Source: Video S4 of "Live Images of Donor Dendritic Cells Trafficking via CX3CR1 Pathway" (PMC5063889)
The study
The authors transplant hearts from CX3CR1-GFP/+ donor mice (B6 background) into the abdomen of fully mismatched BALB/c mice and use intravital microscopy to follow donor dendritic cells in living, anaesthetised recipients.

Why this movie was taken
It is one of several recordings of the beating cardiac graft at 72 h after transplant; sessions were also held at 3 and 24 h. GFP (green) reports cells expressing CX3CR1, which the authors treat as donor dendritic cells. TAMRA-dextran was injected intravenously as a blood-pool tracer; red is presumably this tracer, though the paper does not state the colour. Imaging used a video-rate confocal microscope with a thin lens probe and suction to steady the tissue, so some motion may remain. Single panel; no clock or scale bar visible; frame interval and scale not given.

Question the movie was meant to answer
Where are GFP-positive cells in the graft at this time, and do their position or shape change?

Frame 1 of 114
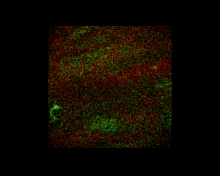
The graft is a donor heart living on the recipient's blood, and every GFP-positive cell in it should be of donor origin, because the BALB/c host carries no reporter. CX3CR1 marks mononuclear phagocytes: the authors read these cells as dendritic cells, though in mouse hearts generally many resident macrophages and some monocytes express it too. Such cells normally sit between cardiomyocytes and capillaries, sampling their surroundings with processes. After transplantation, donor dendritic cells can leave the graft and carry foreign MHC to host lymphoid tissue, priming T cells. The movie asks whether donor cells still present at 72 h hold their place and shape or move.

At least one donor cell clearly remains. Its thick, bright end, probably the cell body, continues into a thin arc ending in a faint tip, an elongated form that fits a tissue phagocyte better than a rounded blood cell. The arc curves around an unlabelled space, possibly a myocyte or small vessel. Dextran, the presumed blood tracer, forms broad, ill-defined bands, suggesting perfused vessels, although leakage could also blur them. A small, round GFP spot lies within one band and could be an intravascular cell. The diffuse GFP patches may be out-of-focus cells or muscle autofluorescence. One frame cannot show migration.

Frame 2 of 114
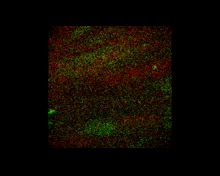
The graft muscle deforms locally, probably with the heartbeat, and carries its donor cells with it; neither crawling nor retraction is needed to explain this step. The arc-shaped cell's bright body and the broad diffuse GFP patch deeper in the same region shift together, in the same direction and by a similar amount. The cell's thin arc has not clearly been withdrawn: the same shift would push most of it beyond the field edge, and a faint GFP remnant lies about where its far tip should now be.

The small GFP-positive spot in the dextran band barely moves, so the two sides of the field are not displaced together at this instant. Contraction may reach that side later, the line-by-line scan may have sampled it earlier in the same beat, or suction may hold it more firmly; one step cannot tell these apart. The spot's persistence argues against a cell carried freely by the blood. If it is inside the vessel, it is probably adherent; a perivascular phagocyte fits equally well. The dextran bands keep their general arrangement, with no clear new leakage.

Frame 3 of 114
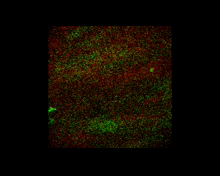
The two sides of the myocardium are probably at different points of the same beat: the arc's side has begun to recoil while the dextran band's side is only now being carried out. The bright GFP-positive body moves slightly back toward the field interior, and the diffuse GFP patch deeper in that region moves the same way, somewhat further. Across the dextran band, the small GFP spot and a faint diffuse patch move the opposite way. Their step has much the same direction and size as the one the arc's side took a frame earlier, so a delayed copy of one movement explains it better than the two sides contracting toward each other. The delay could be a spreading contraction, or simply the scan reaching different lines at different moments.

The arc-shaped cell's far-end GFP remnant becomes clearer and keeps about the same spacing from the body, strengthening the case that its process left the field rather than retracted. The body's sharper, pointed outline could come from focus or tissue strain, so it does not establish a shape change. The small spot remains compact and is not swept away, again favouring a held cell over a free-flowing one.

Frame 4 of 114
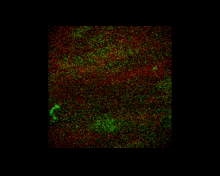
The arc-shaped donor cell did not retract its process: the beating muscle carries it back into the field, and its whole curve reappears, with the bright end, bend and far end about as far apart as before. The pointed outline in the last frame was therefore mostly the field edge cutting through the cell. GFP is now bright at the bend and far end too, so which thickening holds the nucleus is less certain, and two touching cells are possible. Its curve still encloses an unlabelled space, as a phagocyte wrapped around a myocyte or small vessel might.

The small GFP spot and the faint patch beyond the dextran band now recoil too, in roughly the same direction as the arc. The large diffuse patch moves little because it had already come most of the way back, so the whole field has returned close to where it started. The spot dims but stays in the band, probably from a focus change; it remains a held cell. None of this requires crawling.

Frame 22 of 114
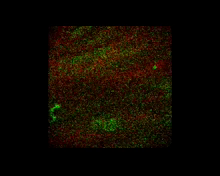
The donor cells stay anchored in the myocardium over many cycles of motion, and no migration or remodelling is visible. The graft muscle carries the arc-shaped cell briefly outward and then returns it to nearly the same place, an elastic movement expected of a phagocyte lodged between myocytes and vessels.

The cell keeps its curve, its two ends and the unlabelled space it encloses. GFP at the bend is weaker than before, but it fluctuates as the tissue moves, so focus and noise explain it better than thinning of the process. This makes brightness a poor guide to where the nucleus lies.

The small GFP-positive cell remains in its dextran band, strengthening the case that it is adherent or perivascular. The dextran bands show no clear new leakage, and the diffuse GFP patches persist. Tissue phagocytes generally crawl micrometres per minute, so if these frames span only seconds, this stability cannot exclude slow migration.

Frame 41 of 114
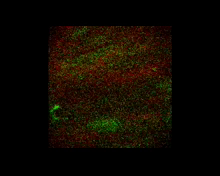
The donor cells still hold their places in the graft, and no migration or lasting shape change is visible. The arc-shaped cell keeps its bright end, its curve and the unlabelled space it encloses. Its far end now hooks inward with a faint extension. Single frames show this extension only intermittently, but its average brightness over these beats matches the earlier ones, so it is better read as a standing fine process near the limit of detection than as a new protrusion. The muscle carries this cell outward only briefly before it returns, as a short contraction within a longer rest would do; the recipient's breathing could also move an abdominal graft.

The small GFP-positive cell stays in its dextran band and looks dimmer and more mixed with dextran. Its GFP is low in this frame while the dextran signal at its position is unchanged, so the mixed look comes from weaker GFP, probably a slight depth change, and does not show dextran uptake. A faint GFP speck in the band's opposite part is too fleeting to count as an arriving cell. The bands show no clear new leakage.

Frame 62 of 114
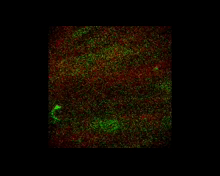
The donor cells remain anchored while the graft keeps moving, with no net migration or lasting change of shape. The arc-shaped cell still leaves briefly with the muscle and springs back to its earlier place, its bright end and the unlabelled space it encloses intact. Its far end now slants away without the inward hook, and the faint extension there is hard to see in this frame. Over these beats, however, the extension is on average as bright as before, so a standing fine process, dim enough to be lost in single frames, is more likely than repeated growth and retraction.

The small GFP-positive cell keeps its place in the dextran band. Its GFP is brighter than in the last note while the dextran signal at its position is little changed, so it looks less mixed with tracer without any tracer having been lost. The overlap therefore neither supports nor excludes uptake, and the cell may lie beside or be stuck inside the vessel. The speck in the band's opposite part is no longer distinct, so it gives no evidence of a settled cell. Dextran is slightly clearer near the large diffuse GFP patch, probably a vessel in better focus rather than spreading leakage.

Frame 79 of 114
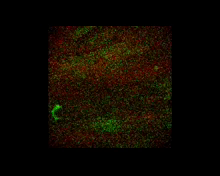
The donor cells keep their places in the graft, and no net migration or lasting remodelling is visible. The arc-shaped cell still swings out with the muscle and is back within a frame, so its attachment to the surrounding tissue survives repeated strain. Its GFP now runs almost unbroken from the bright end through the bend to the far end, around the same unlabelled space. This continuity makes one curved phagocyte more likely than the two touching cells considered earlier, though two in close contact remain possible. The bend looks thicker, but its width varies as the tissue moves, so a better focal plane explains it more simply than cytoplasm flowing into the process.

The small GFP-positive cell stays in its dextran band, fainter and blurred, as a held cell shifting slightly in depth would appear. The dextran near the large diffuse GFP patch is weaker rather than more widespread, supporting a vessel drifting through focus over progressive leakage.

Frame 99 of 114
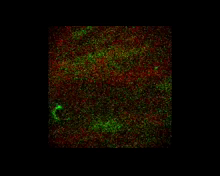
The donor cells remain lodged in the same parts of the myocardium, with no net migration or lasting reshaping. The arc-shaped cell still swings out with the muscle and returns, curved around the same unlabelled space. Its bright end looks more compact and the adjoining bend thinner, undoing the apparent thickening of the last note. That reversal fits tilt, focus and noise better than cytoplasm moving along the process.

A faint trail again leads inward from the far end to a dim speck, much as the extension did earlier. Averaged over these beats it stands clearly above background and is as bright as in earlier intervals, so it is a lasting structure and not noise. A standing fine process of the same cell is the likeliest reading, though a small gap near the far end leaves room for a separate piece of another cell.

The small GFP-positive cell stays in the same place beside dextran. It is no brighter than in the last note, but it flickers from frame to frame around the same average level, so its fading there was not departure or lasting GFP loss. It remains adherent or perivascular. The dextran band is somewhat more distinct without clearly spreading, so progressive leakage is still not evident.

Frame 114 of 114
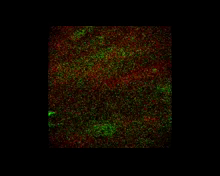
The donor cells end the movie still anchored. The graft muscle is carrying them through another outward swing, and no cell has crawled away. The arc-shaped cell was whole and in its usual place one frame earlier; now its bend lies beyond the field edge, leaving the bright end and a faint far end at nearly their earlier spacing. The small GFP-positive cell, the diffuse patches and the dextran band shift in the same general direction but less far, so the myocardium strains unevenly; suction holding some parts more firmly is one possible reason, and different timing across the field another.

The extension inward of the far end travels with the arc-shaped cell and keeps its usual brightness during the swings. This fits a standing process, though a separate cell fragment in the same tissue would move likewise.

The small GFP-positive cell is about a quarter dimmer over these last frames than over the preceding stretch, while the arc-shaped cell's bright end stays steady. That argues against general bleaching and fits the compact cell slipping slightly out of the focal plane, though it cannot show whether the cell or the tissue moved in depth.

Across about 34 motion cycles, at least one donor phagocyte remains in the graft at 72 h, curved around an unlabelled space. Another GFP-positive cell, held in or beside a vessel, keeps its position relative to nearby tissue to within about a quarter of its own width. Neither shows net migration or lasting reshaping, but slow crawling remains untested if the recording spans only seconds.

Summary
The donor heart's moving muscle strains its resident phagocytes and returns them, while the cells themselves stay put. At 72 h, at least one GFP-positive donor cell wraps around an unlabelled space (frame 1). The muscle swings this cell outward (frames 2–3) and brings it back intact (frame 4). The swing repeats every 3.3–3.4 frames throughout, about 34 times, with a short excursion and a longer rest, most simply the graft's heartbeat, though breathing is not excluded. Every landmark in the field follows the same cycle. The arc's side moves furthest and slightly earlier than the far side of the dextran band, either because contraction spreads or because the scan reaches the lines at different moments.

The curve persists through frames 22, 41, 62, 79 and 99. A faint fine extension inward of its far end is present at constant average brightness throughout and travels with the cell, so it is a standing structure lost in noise in single frames. A small, compact GFP-positive cell stays in or beside a dextran band, flickers from frame to frame and ends about a quarter dimmer (frames 100–114) while the arc's bright end stays steady, probably a slight depth shift. The dextran bands, presumably perfused vessels, show no progressive leakage. The diffuse GFP patches also persist, but their identity remains unknown.

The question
Partly answered. One elongated GFP-positive cell lies in the myocardium, and a compact one lies in or beside a presumed vessel (frames 1, 41 and 79). Neither shows net migration or lasting reshaping: the whole field drifts inward slightly, the compact cell keeps its place relative to nearby tissue to within about a quarter of its width, and the apparent losses in frames 3 and 114 are tissue displacement past the field edge. Movement would have been seen: in companion Video S2, with nearly the same motion cycle per frame, a roundish GFP-positive cell travels several cell widths along a dextran band over a comparable number of frames.

The movie cannot show whether cells migrate slowly, because the interval is unknown; if each cycle is a heartbeat, the recording lasts only seconds. A single focal plane cannot place the compact cell inside or outside the vessel, and GFP alone cannot separate dendritic cells from macrophages or monocytes. Departure since 3 or 24 h cannot be judged here, although the approach as a whole has been used to show donor dendritic cells leaving abdominal heart grafts in a CX3CR1-dependent way (PMC7010807).

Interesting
1. The arc-shaped cell encloses a space without obvious dextran signal, though the video's colour coding also suppresses dextran next to bright GFP. It may embrace a myocyte, an unperfused vessel or lymphatic, or a dying cell it is engulfing. The curve is certain; its target is a guess. Vessel, lymphatic and cell-death labels with z-stacks would identify it.

2. The compact cell survives repeated motion without being swept away. It could be an adherent donor monocyte, since patrolling CX3CR1-positive monocytes have been seen in mouse heart vessels (PMC7010807), or a perivascular macrophage. Persistence is fairly certain; identity is not. Intravenous anti-CD45 labelling, with Ly6C staining and longer imaging, could separate these.

3. The compact cell may have a longer history than this movie. A late stretch of Video S3 passes over this same tissue, and a compact GFP-positive cell lies there in the same band, less than one cell width from its place here. The moving roundish cell of Video S2 lies along a dextran band beside the diffuse GFP patch that is also seen early in Video S3. One cell travelling along a vessel and then stopping would fit, as would several adherent cells. The shared field is fairly certain; the cell's identity across movies and the order of recording are not. Continuous timestamped imaging of the same field would test it.

